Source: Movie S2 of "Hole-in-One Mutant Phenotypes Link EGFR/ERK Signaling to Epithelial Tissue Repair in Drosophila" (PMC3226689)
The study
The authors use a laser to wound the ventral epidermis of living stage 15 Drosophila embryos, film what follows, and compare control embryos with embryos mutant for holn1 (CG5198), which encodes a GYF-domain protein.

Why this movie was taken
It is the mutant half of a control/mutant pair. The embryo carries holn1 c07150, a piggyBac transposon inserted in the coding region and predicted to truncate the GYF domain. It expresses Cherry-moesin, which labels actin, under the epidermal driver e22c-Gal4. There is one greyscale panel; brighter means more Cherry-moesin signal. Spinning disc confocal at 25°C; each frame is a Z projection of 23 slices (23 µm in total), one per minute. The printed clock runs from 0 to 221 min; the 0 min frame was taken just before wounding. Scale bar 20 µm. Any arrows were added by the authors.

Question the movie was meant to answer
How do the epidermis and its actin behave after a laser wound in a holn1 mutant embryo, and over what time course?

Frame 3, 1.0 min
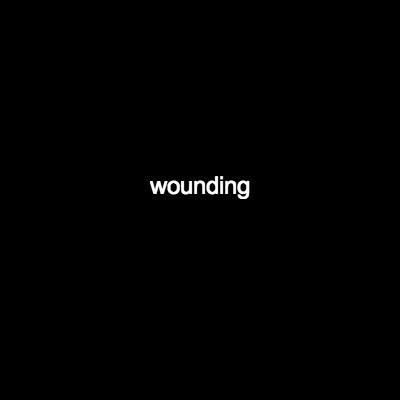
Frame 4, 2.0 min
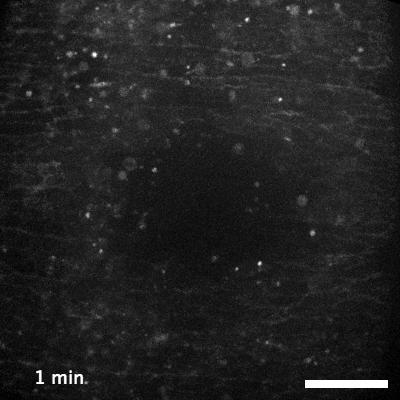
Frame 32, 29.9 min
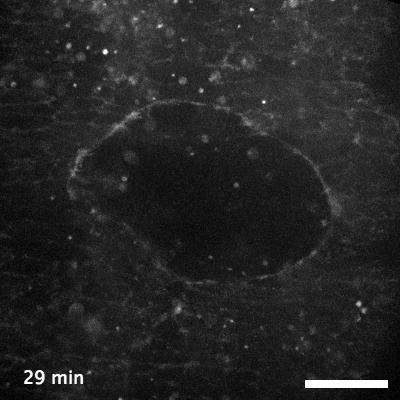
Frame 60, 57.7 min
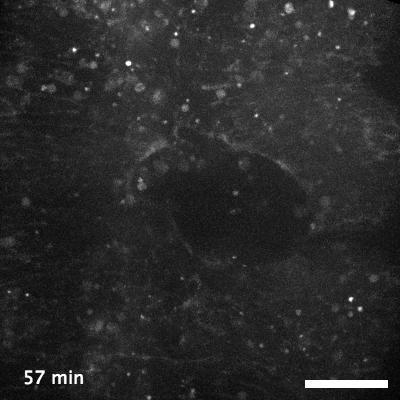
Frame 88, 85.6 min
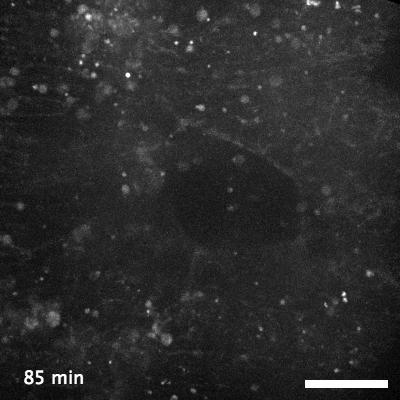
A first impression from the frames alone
The cable breaks between its two strongest arcs, and a free end curls into a hook-lined notch. Seen: at 30-37 min the ring is brightest and smoothest on either side of this point, while the weak stretch lies on another flank. By 43-49 min the two bright arcs are offset and a small actin-lined hook or pocket sits between them, pointing away from the hole; it is still visible at 56-57 min. The weak flank shows no such notch and advances. Inference: the link fails where load is probably highest, and the hooked end looks like a recoiled or locally unloaded cable. That favours rupture of one cell-to-cell link over uniform disassembly. One margin cell that stopped contracting, or a fold in the sheet, could look the same.

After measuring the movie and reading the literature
One stretch of wound edge lags behind
In one mutant fly embryo, a short stretch of wound edge with a faint actin cable, perhaps one cell, falls behind as the neighbouring edge advances, leaving a hook-lined dent that looks like a snapped cable but shows no lasting pulling apart of ends at one frame per minute.

After a laser wound, edge cells build a shared actin cable that draws the hole shut. The first reader saw a hook-lined notch at 43-57 min in a holn1 mutant and read it as a cable that snapped where load was highest. Load, junctions and myosin were not imaged, so that cause cannot be tested here; what can be tested is whether the ends pull apart.

The notch is real: one pocket in one mutant movie, best at frames 47-59 and printed without comment in Fig 3B. It is not a point break between two arcs. It is a thin stretch of margin about 40 px long between a thick left arc and a bright node, a layout already visible by frames 18-24. The link on its left was dim, bright and dim again from frame 20 onwards, with no single step to darkness. It was not uniquely weak, however: a stretch of the right arc was as dim at frames 33-36.

A snapped cable should part along its own line. Measured against a bead and then against three patches of nearby sheet at three thresholds, the hook tip wanders by several pixels without steady retreat, and the left end moves towards it. The lasting change is across the margin: the left arc moves inwards by 13-20 px in 10 min, even relative to the sheet beside it. One piece of edge advances while its neighbour lags.

Some measurements count against a simple lag. The pocket floor slackens outwards by 4-9 px, depending on the reference. Depth was already 8-11 px at frames 33-36 from the ring's curvature, so the net gain to 18-23 px is about 10 px. The jump between frames 46 and 47 is mostly a protrusion being counted, but a quick slip inside that minute remains possible. The end-separation test also lacks a known cut cable to prove its sensitivity.

Protrusions act here too: the authors' arrows at frames 39 and 41 mark them at this spot. That the lagging stretch is one cell, and the hook its drawn-out side, is inference.

The single control has no pocket this deep, but by eye has a milder step at frames 25-30 that smooths out. Nothing ties the feature to holn1. Uneven cable actin with a deformed edge is reported in dorsal closure mutants (PMC10112930), and uneven wound cables are recognised in a review. What remains is one live example of an ordinary irregularity, wrongly read as a break.

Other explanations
1. Rupture of one cell-cell link with recoil (first reader). For: a dark gap at 47, offset ends, floor slackening by 4-9 px. Against: the link was dim from frame 20 on and varied; no lasting tangential separation; the left end moves towards the hook. A slip finished within one frame interval is untested. About 0.13. 
2. Protrusions account for the hook. For: authors' arrows at frames 39 and 41 mark protrusions here; a spike at 36 and 46-47; a faint sheet edge at 43-53. Against: does not explain the growing offset. About 0.1 alone, likely a contributor. 
3. Fold of the sheet or projection of 23 slices. For: curved embryo, overlapping ends at 55-59. Against: nearby beads and patches stay trackable. Not testable without the z-stack. About 0.1. 
4. Drift, focus or encoding artefact. Against: same result with four local references and three thresholds. About 0.02.

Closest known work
Nearest opened: PMC10112930, Zasp52 (passages): zasp52 apc2 double mutants show uneven F-actin in the leading-edge cable with local deformation, read as uneven tension. Same: uneven cable goes with a deformed margin. Differs: dorsal closure, other genes, fixed tissue. What is left as new is only a live time course of one such dent at one wound edge. 
PMC3226689 (opened): same movie; protrusions marked at this spot and notch visible in Fig 3B, undescribed. 
PMC3994776 (passages): fly wound cable draws the edge; no notch in the passages read. 
PMC13016479 (passages): review citing models with heterogeneous actomyosin along the wound edge. 
PMC7665897 (passages): dorsal closure actin; no notch in the passages read. 
PMC7810754 (search abstract only): discontinuous cables in apoptotic extrusion. 
Closed papers could not be searched.

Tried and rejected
Whole-frame registration: dominated by moving debris. Polar ring tracing to score notches in both movies: left the margin, so there is no control score. Least-cost path: failed at frames 30, 32, 34, 39, 58 and 60. Bead A jumped and was dropped. Rupture with lasting recoil: tested with bead B and then with three patches and three thresholds, not supported. Claim that the link was uniquely weak before the notch: tested against the right arc and withdrawn for frames 33-36. The end-separation test has no positive control, since no cut cable exists in these movies.

